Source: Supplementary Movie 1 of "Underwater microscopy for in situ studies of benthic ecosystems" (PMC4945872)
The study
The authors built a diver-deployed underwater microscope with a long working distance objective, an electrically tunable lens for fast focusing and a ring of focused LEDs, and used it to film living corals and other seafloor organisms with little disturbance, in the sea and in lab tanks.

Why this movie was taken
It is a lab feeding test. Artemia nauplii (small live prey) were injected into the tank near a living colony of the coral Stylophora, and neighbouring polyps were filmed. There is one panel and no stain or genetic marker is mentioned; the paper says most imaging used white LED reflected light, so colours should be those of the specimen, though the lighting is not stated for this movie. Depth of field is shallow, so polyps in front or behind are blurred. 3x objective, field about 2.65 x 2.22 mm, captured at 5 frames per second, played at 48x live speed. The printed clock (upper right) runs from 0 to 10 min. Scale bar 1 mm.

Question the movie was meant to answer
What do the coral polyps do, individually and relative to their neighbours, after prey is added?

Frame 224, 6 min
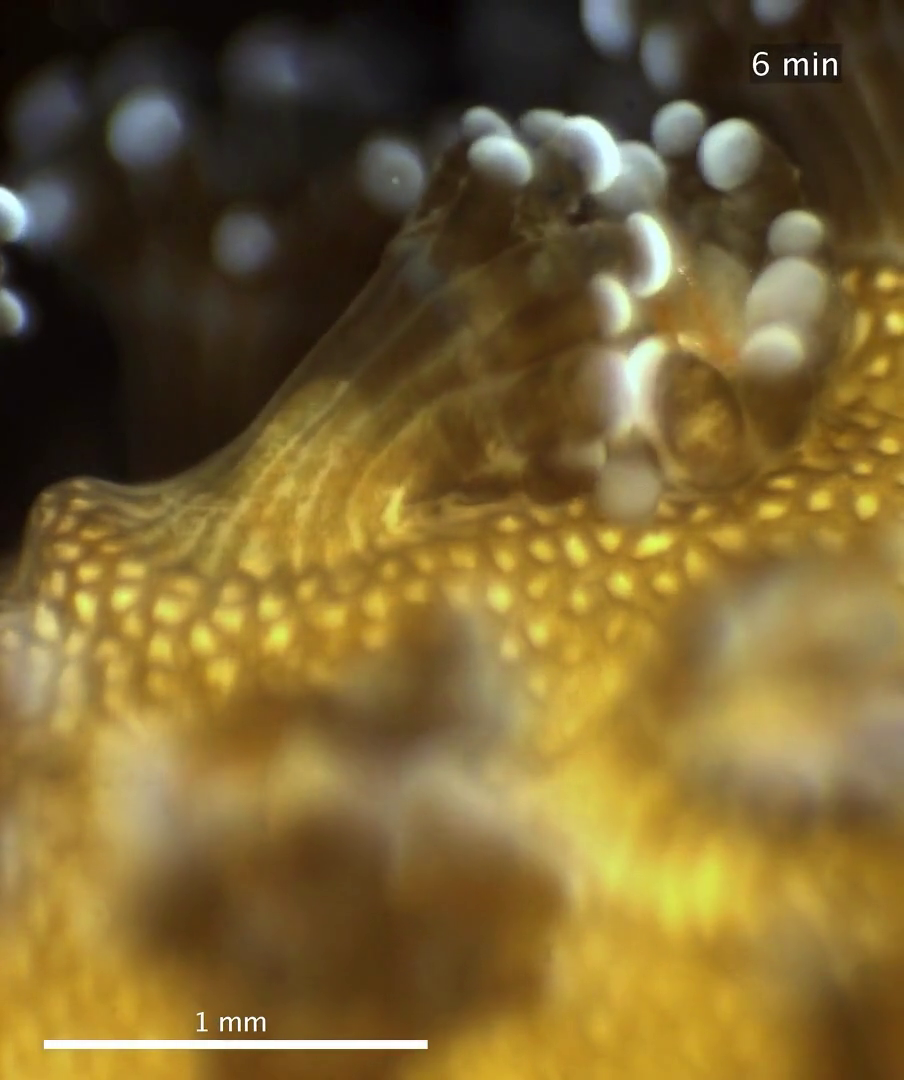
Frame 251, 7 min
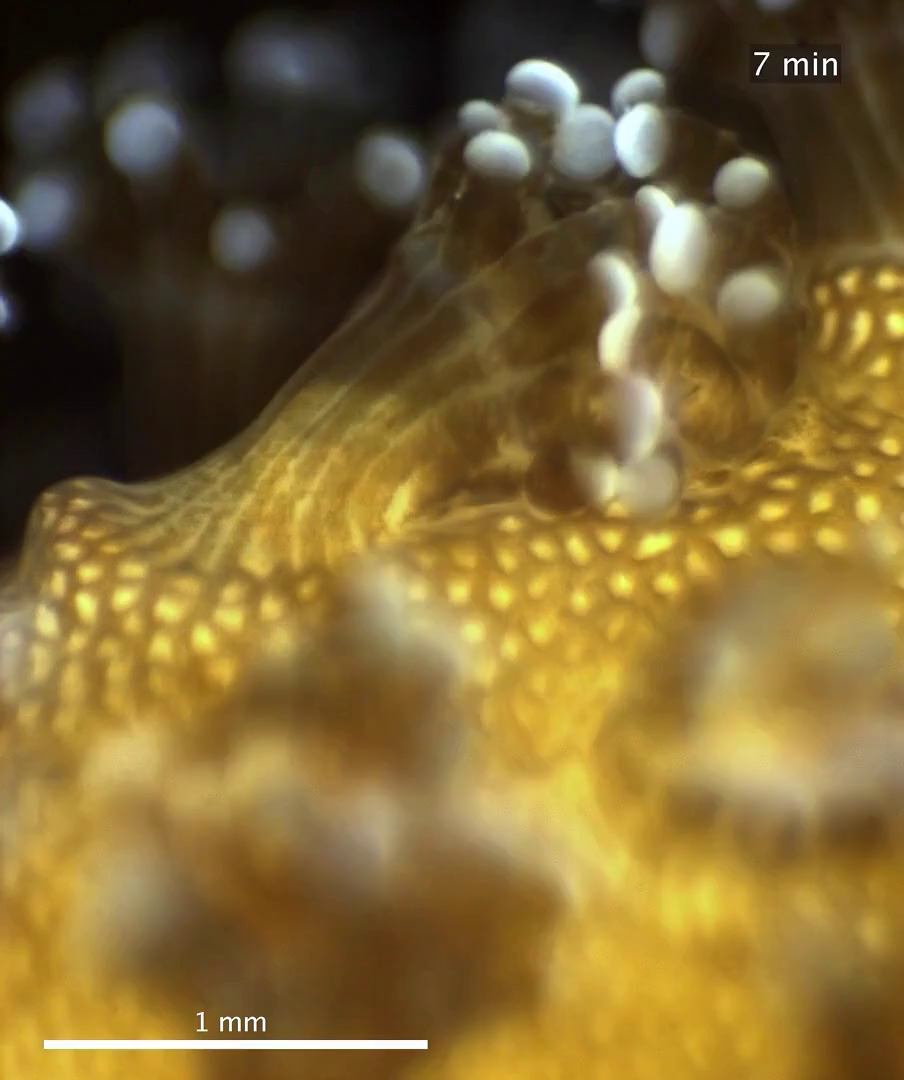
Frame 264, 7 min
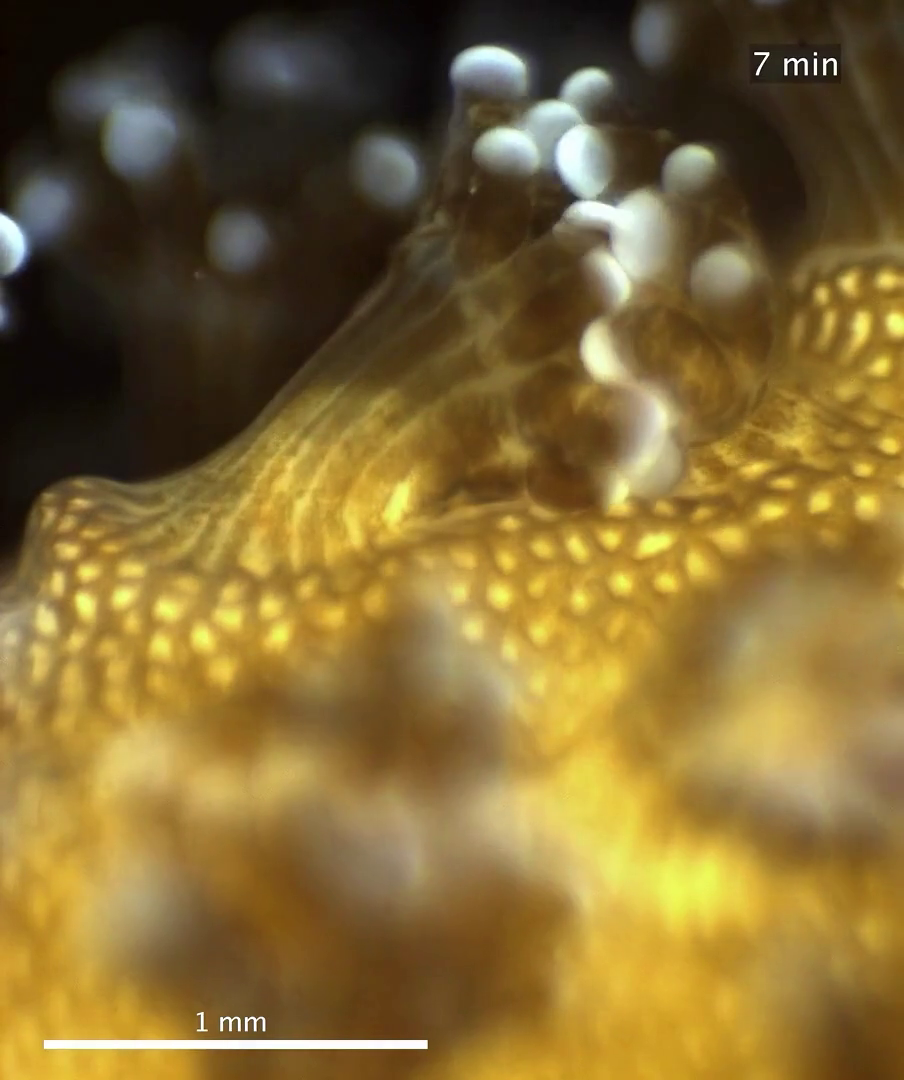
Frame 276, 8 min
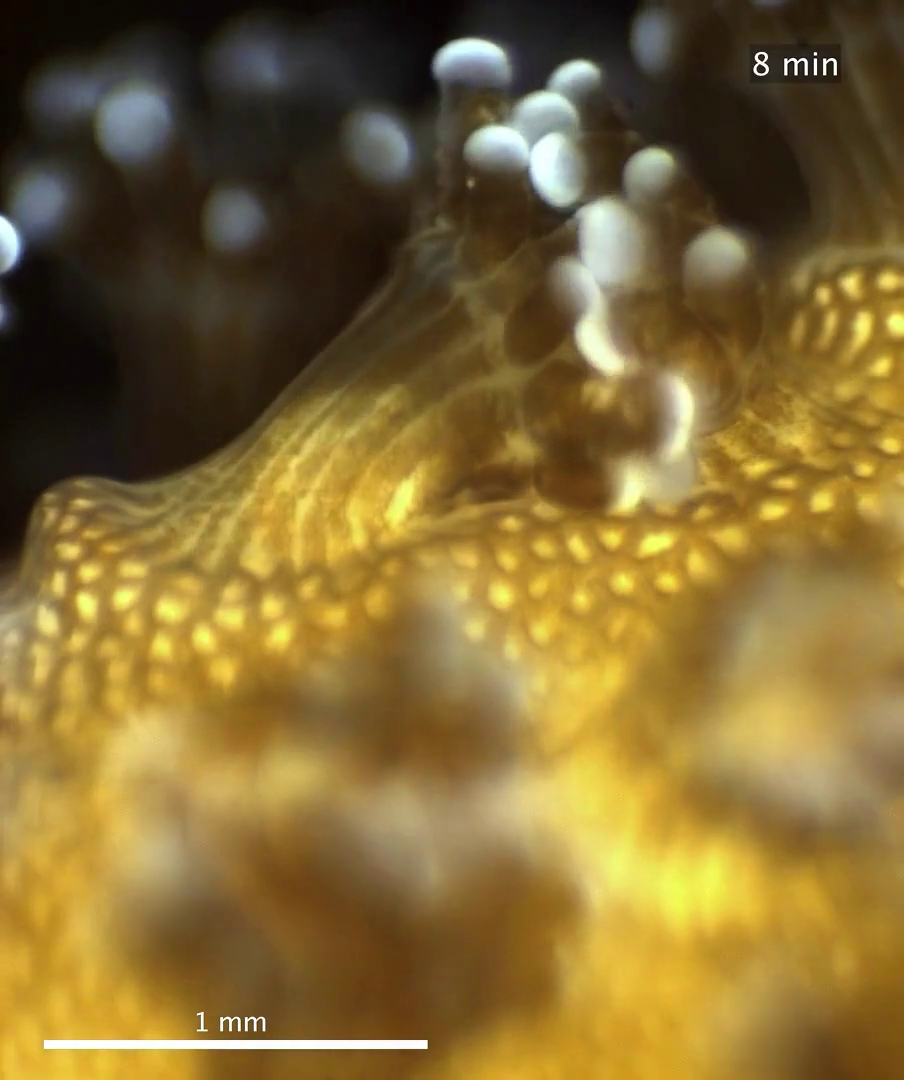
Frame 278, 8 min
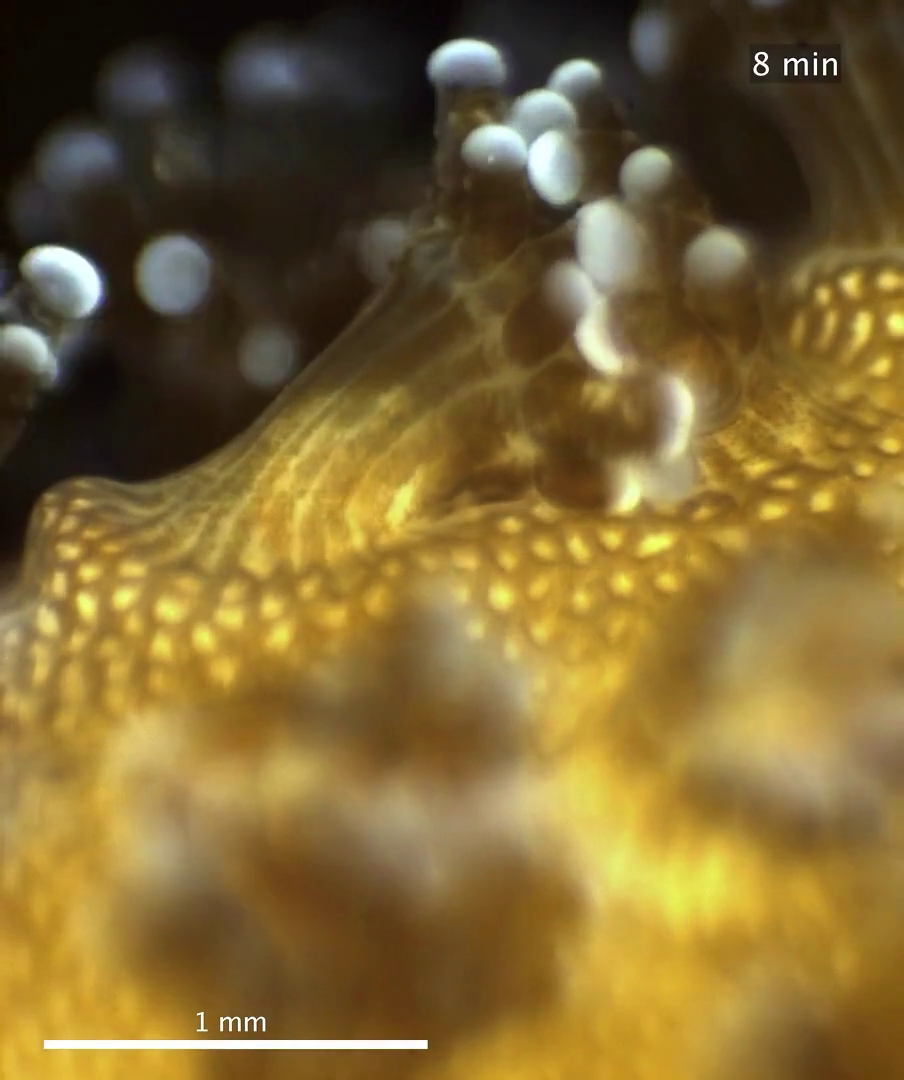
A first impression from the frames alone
Two clonemate crowns close from both sides over held prey and interlock tip against tip. Frames show: the neighbor reaches first (about frames 41-205), then the feeding polyp leans back toward it. By frames 247-278 pale tips that seem to come from alternate polyps form a flattened zigzag along one line, just as the last orange prey material is hidden. Contact lasts to the end with no sustained recoil. Inference: the crowns could form a temporary shared chamber that keeps prey, mucus or digestive products in, so food might be handled by two polyps outside their bodies as well as through internal canals. Alternative: this is habitual crown contact, seen in another movie of this study with no prey addition described, that happened over a catch.

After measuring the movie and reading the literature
Neighbouring coral polyps lock tentacles over caught prey
After one coral polyp caught brine shrimp, its neighbour bent over, the two closed in from both sides and their tentacle tips meshed for a minute or so; the source paper already describes this pair as intertwining tentacles to digest prey together.

What is untested comes first. There is one pair, one catch, no prey-free control and no tracer, so neither the trigger, nor digestion by both polyps, nor a sealed chamber can be established from this movie.

What is seen is clear. A Stylophora polyp on the right holds several orange brine shrimp. Its left neighbour bends over; one tracked tip travels about 0.40 mm relative to the colony between frames 110 and 224. The feeding polyp then bends back: one tracked tip moves 0.37 mm between frames 224 and 280, about 90 seconds, while nearby tissue moves only 2-5 pixels. This return is slower than my first estimate, and the same tip had already crept about 0.08 mm earlier, so the turn-taking is not absolute.

From about frame 241 the pale tips form a zigzag. Traced by eye, 7 of 7 tips alternate between the polyps, but one is uncertain, and leaving it out breaks the pattern at one place. By about frame 302 the order has changed. The first reader's zigzag is therefore right but brief, while the contact lasts to the end. The last orange is hidden at about frames 250-255, judged by eye since colour counts failed.

The source paper already reports this. It says polyps that had captured many nauplii joined neighbours 'by intertwining their tentacles to digest their prey', and Figure 4a-c shows the same pair at 0, 3 and 10 minutes. The supplement's figures do not show this experiment.

The wider inference is weak. Dark gaps between the crowns at frames 241-252 and 320 speak against a tight seal, and packing of round tips could give the zigzag (inference). Movie 2, without added prey, shows crown contact in 4 of 4 clips, clearly two-sided in 2, for a similar time. That counts against prey as the necessary cause, so I lowered its probability. It is not decisive: the clips were selected and the authors say contact often followed possible plankton capture. A resolved alternating line appears in 0 of 4 clips, but the viewing angle differs. Movie 3 was uninformative. Prey stealing by the neighbour also remains open.

Searches found no closer account. What is left as new is the timing and distance of each polyp's bend and a short-lived tip order, for a single pair. I score it as already in the source paper.

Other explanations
(1) Habitual contact that coincided with a catch, about 0.3. For: 4 of 4 Movie 2 clips show crown contact without added prey, with similar duration. Against: the authors say that contact often followed possible plankton capture, so Movie 2 is not food-free; it is also selected footage. (2) Prey stealing by the neighbour, about 0.2, overlapping the main reading. For: the neighbour moves first. Against: the catching polyp bends towards it by 0.37 mm; transfer cannot be seen. (3) Passive packing of round tips explains the zigzag, about 0.75: it rearranges by about 302; no packing null was tested. (4) Drift, focus or splice artefact, under 0.03: tissue moved 2-5 px against 142 px for the tip at frames 224-280.

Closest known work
Nearest, opened: PMC4945872 (source paper). Same: this very event, intertwined tentacles, communal digestion. Left as new: only the timing and distance of each polyp's movement and the short alternation, for one pair. Not opened (abstracts only): PMC4567339, food tracer from one fed hydroid polyp spreading by internal canals, a different route; PMC8795188 and PMC4753443, Stylophora particle handling and feeding, no paired closure mentioned in what was shown. Searches for cooperative capture by polyps gave nothing closer; Astroides jellyfish capture is an unverified lead from memory.

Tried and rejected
Orange-pixel counts in HSV and Lab as a prey timer: they score tissue and jump about even when prey is plain. Band-edge positions as a speed measure: superseded by tip tracking, which gave a slower return and some earlier movement. The a check registration patch wavered by up to about 15 px between frames 101 and 224, so drift is now taken from two tissue patches tracked through the event. Image-difference cuts in Movie 2 mostly caught ordinary motion; contact durations there come from clock readings by eye.

